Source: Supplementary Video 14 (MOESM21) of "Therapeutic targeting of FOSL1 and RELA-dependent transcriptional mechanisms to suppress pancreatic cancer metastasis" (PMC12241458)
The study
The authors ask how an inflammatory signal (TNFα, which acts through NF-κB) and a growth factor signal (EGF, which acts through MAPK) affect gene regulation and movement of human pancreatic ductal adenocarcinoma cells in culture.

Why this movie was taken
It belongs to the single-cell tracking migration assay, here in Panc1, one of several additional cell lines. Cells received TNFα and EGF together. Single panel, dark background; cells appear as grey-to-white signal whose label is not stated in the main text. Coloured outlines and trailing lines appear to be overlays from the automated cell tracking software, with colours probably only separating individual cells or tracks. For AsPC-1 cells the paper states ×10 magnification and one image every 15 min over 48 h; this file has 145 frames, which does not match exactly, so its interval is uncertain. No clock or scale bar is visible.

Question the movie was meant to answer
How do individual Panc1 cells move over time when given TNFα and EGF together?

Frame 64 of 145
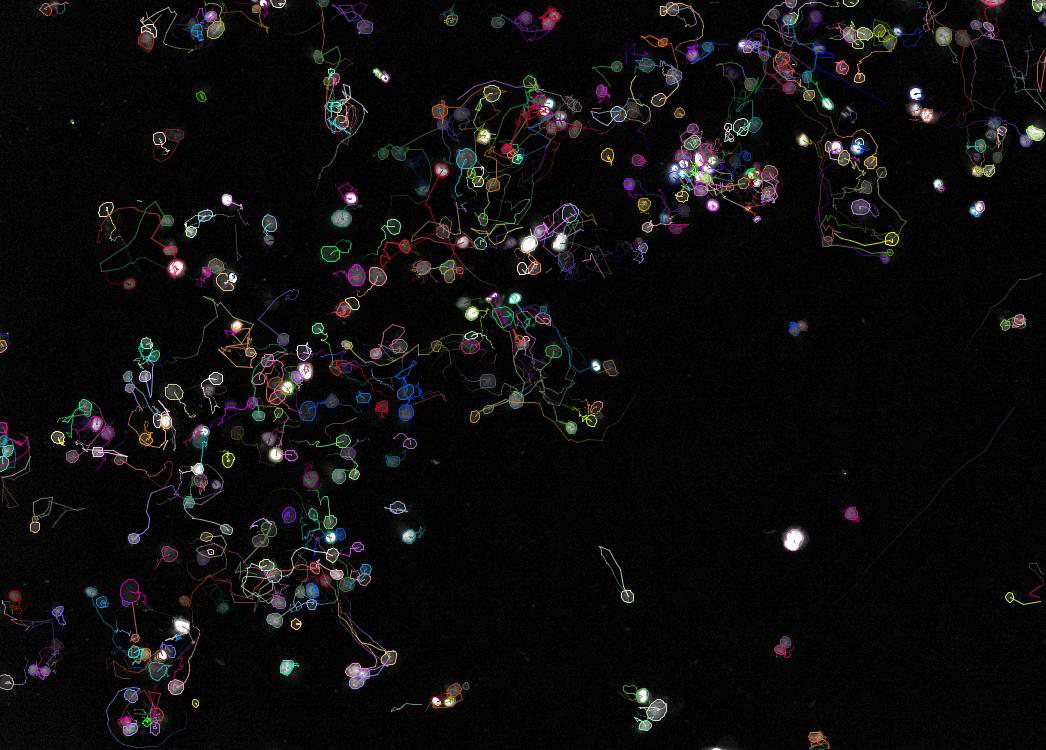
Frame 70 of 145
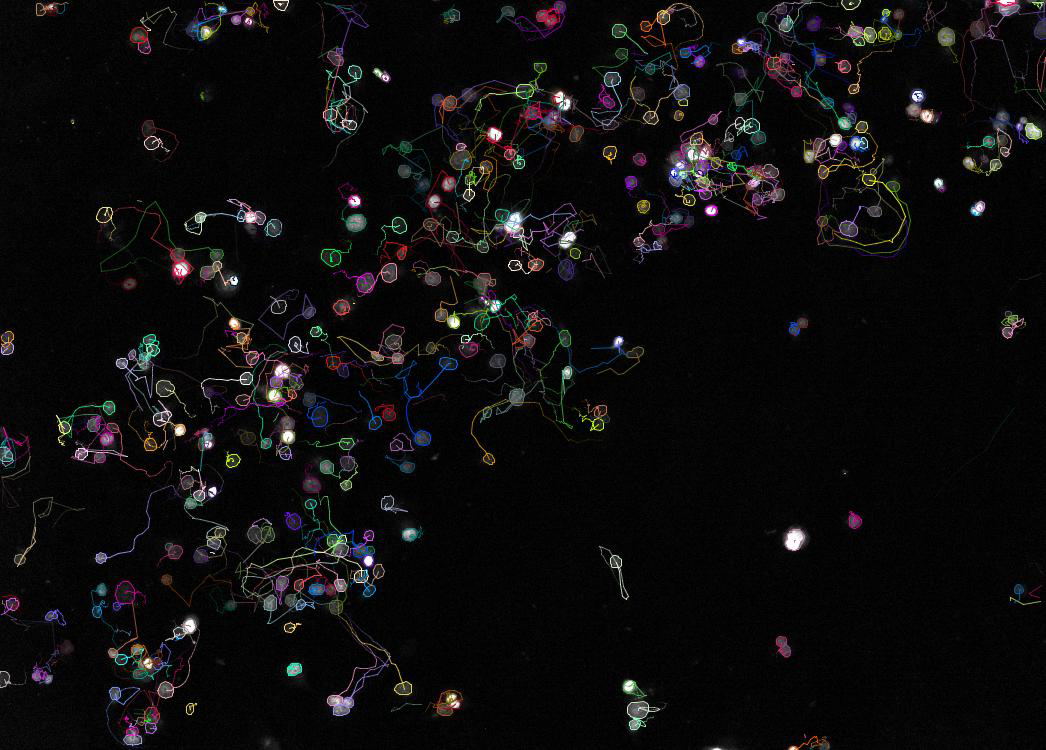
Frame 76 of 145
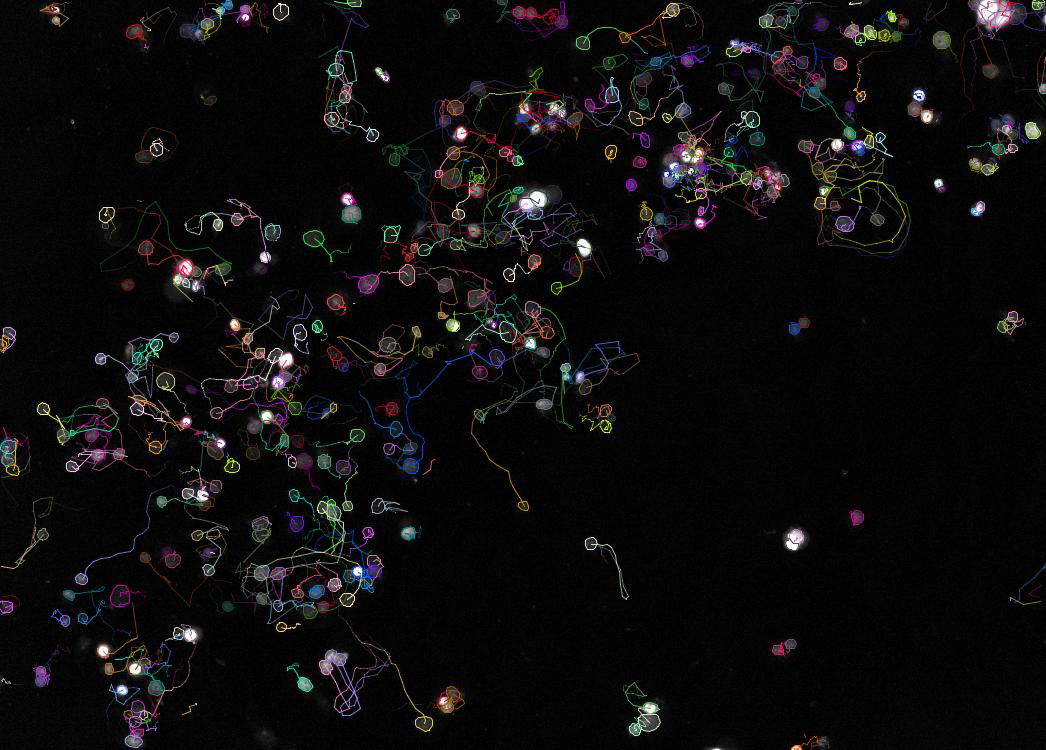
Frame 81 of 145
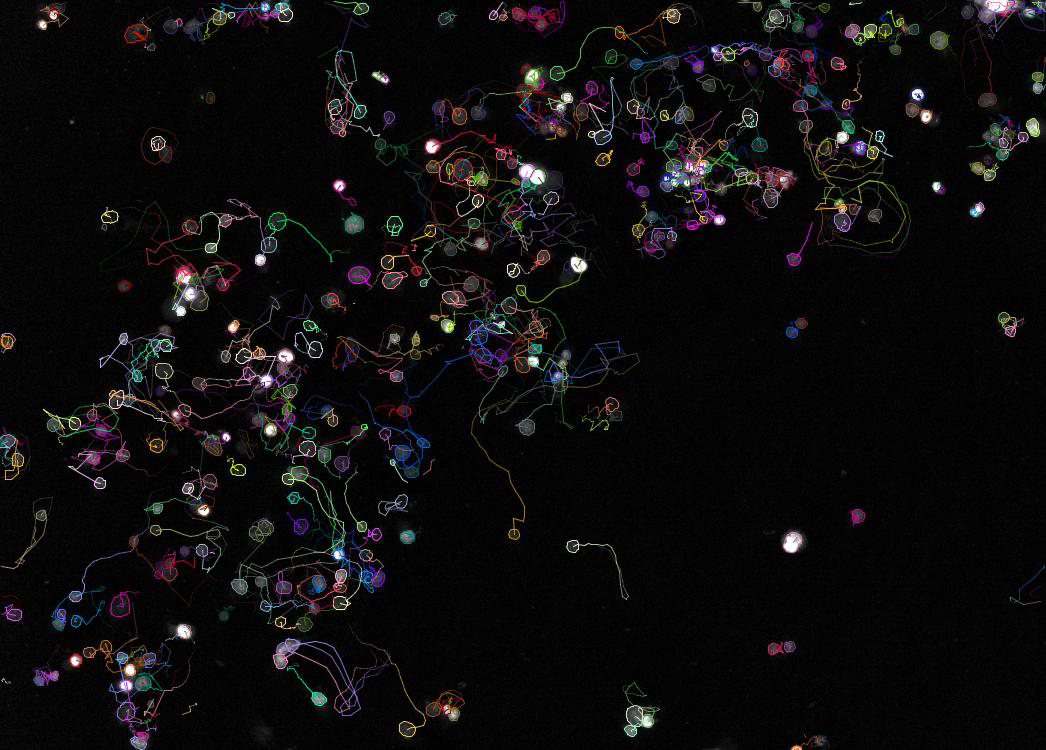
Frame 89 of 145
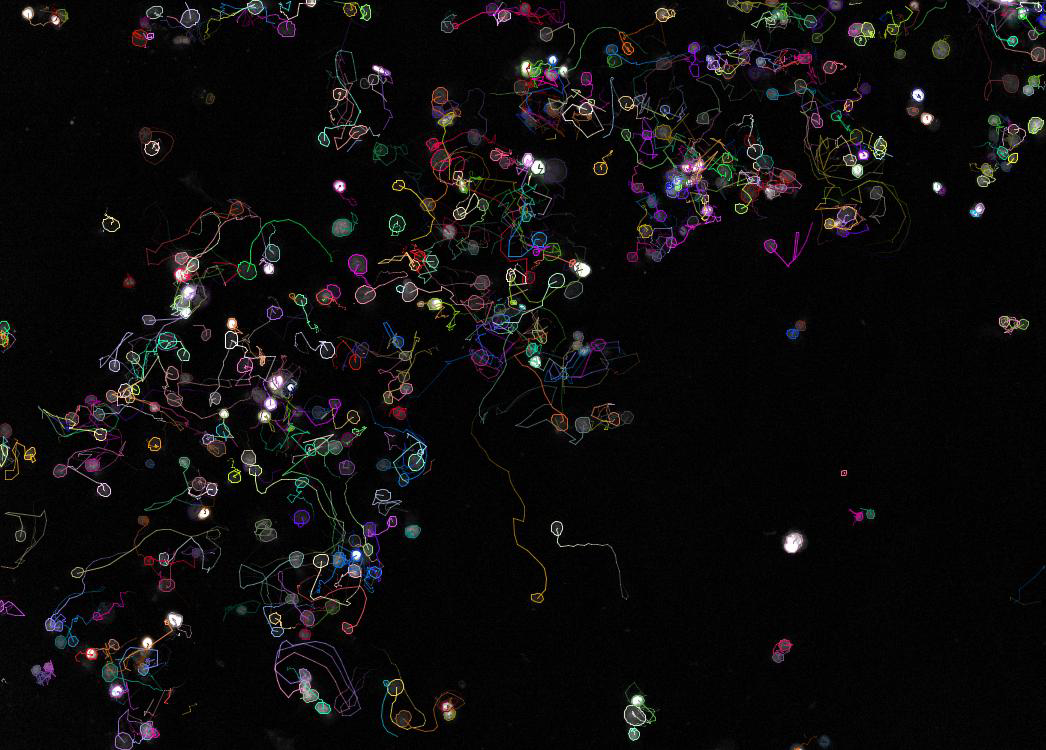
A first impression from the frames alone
Lone cell reverses along its own bent path, corner included, and returns near its starting place. Seen: until about frame 70 the cell shuttles along one short axis. It then runs up that axis, bends about 90 degrees and moves sideways (76-89). From about 96 to 112 it comes back sideways, bends at nearly the same place and runs down close to the original axis, ending near its frame 1 position. The later tail is freshly drawn, not the old overlay. The other open-area cell also retraces about four diameters of its own path (111-120). The notes read each reversal as random repolarisation, but a two-segment retrace with the same corner is less expected from that. Established: some epithelial cells deposit matrix or retraction fibres that bias later movement. Inference: these cells may have a spatial memory in their own footprint, which would raise speed without raising net persistence. Only two cells show it, so chance is possible.

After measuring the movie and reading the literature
A lone cancer cell retraces its own path
One pancreatic cancer cell crawling alone shuttled back and forth over its own earlier path, going further each time, and once followed a bend home; the cause cannot be seen, but other cell types do this by sensing traces they left behind.

What cannot be settled comes first: only nuclei are visible, so neither a deposited trail nor a scratch in the plastic can be seen, and brightfield, staining and conditioned-plate tests cannot be run on this movie. Of 5 mobile objects examined in the open area, 1 retraced a bent path, 1 shuttled over a nearly straight segment, and 3 did neither.

The first cell's behaviour is real and richer than described. It shuttled repeatedly along one axis, turning at nearly the same lower point (frames 20, 41, 66 and about 110), while the opposite turning point receded. Legs grew from about 41 px in 13 frames to about 120 px in 21-24; at the stated but, for this file, uncertain 15 min interval that is roughly 3 to 6 h per leg. On the bent excursion the return lay a median 2.4 px from the outbound path, cutting the corner by up to 9.8 px. It revisits old ground more than shuffled walks do (0.59 against 0.06-0.15), and more than walks keeping its own legs and reversal times (p 0.002; bent part alone 0.002-0.03). It was picked because it was striking, so these values flatter it.

The second cell is weaker support than it looks. It ran back and forth several times, partly after the overlay had lost it. But simple about-turns explain that much overlap (p 0.31 for exact reversals, 0.10 with 15 degrees of scatter), and it was not faster on visited ground. One vehicle cell shuttles too, without reaching significance (p 0.066). No other movie shows a bent retrace, and the other cell lines offer too few lone cells.

Growing amplitude with matched duration, and faster movement on visited ground, are what PMC8257581 reports for MDCK and Caco2 cells guided by their own footprint. The first cell shows all of these. Against this, its lower turning point scarcely moved, which would suit a barrier or groove. I put footprint guidance at about 50% for this one cell, memoryless reversal at 20%, a substrate feature at 15% and chance at 12%.

The paper uses these movies for mean instantaneous speed. Fig. 2 and Supplementary Figure S2 show tracks and speed; S2F even displays the bent trail, but nothing analyses retracing. This is best treated as a single likely case of a known behaviour in a new cell line. Any link to TNFα and EGF, and any general claim about Panc1, is untested.

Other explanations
1. Internal polarity reversal, about 180 degrees, with no memory of place (about 20%). For: fully adequate for the second cell (p 0.31 and 0.10). Against, first cell: overlap exceeds the same legs with redrawn reversals, p 0.002; bent part 0.002-0.03; amplitude reaches about 100 px net, too far for a nucleus sliding in a stationary cell.
2. Pre-existing groove, scratch or adhesive strip (about 15%). For: fixed lower turning point, same corner both ways. Against: no line in the fluorescence background, return cuts the corner by up to 10 px, second cell uses another axis. No brightfield, so not excluded.
3. Chance plus selection of a striking cell (about 12%). For: 1 of 5 objects here and 0 of 15 vehicle segments show a bent retrace. Against: checks.
4. Neighbour effects (about 3%). The second cell comes near at frames 76-96, the time of the far reversal; shuttling predates it by 70 frames.
5. Drift or overlay artefact (under 1%). The nucleus itself moves; a static object does not.

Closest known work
PMC8257581 (opened in passages), Cell migration guided by long-lived spatial memory, Nat Commun 2021. Same: isolated epithelial cells shuttle over visited ground with growing amplitude and period and near-constant ratio, move faster on conditioned substrate, and deposit fibronectin and laminin; MDCK and Caco2, partly RPE1. Differs: micropatterned 1D and 2D substrates, hundreds of trajectories. Left as new: one Panc1 cell without a stated pattern, under TNFα/EGF, going home around its own bend; no footprint shown.
PMC10431708 (abstract only): fibroblast tracks as spatial memory for cancer cells; the trail is another cell's.
PMC3341393 (abstract only): keratinocytes and other lines deposit laminin-332; no retracing.
Source Fig. S2H: LAMC2 induced in AsPC-1 and L3.6pl, not tested in Panc1.
Searches on Panc1 oscillation and pancreatic self-trails found nothing closer.

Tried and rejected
Second cell as independent proof of memory: fails when reversals are kept (p 0.31 exact, 0.10 at 15 degrees). Visited-ground speed advantage as a general rule: present in the first cell, absent in the second. Treatment specificity: 0 of 5 isolated segments in the TNFα/EGF movie and 2 of 15 in vehicle reached p<0.05. The automated tracker cut both retracing cells into pieces (p 0.115 and 0.082), so this scan misses the very case visible by eye and its negatives carry little weight, even though the score finds strong synthetic retracing in 50 frames. Other lines: 0 of 5 segments significant. Fluorescent line under the path: none.

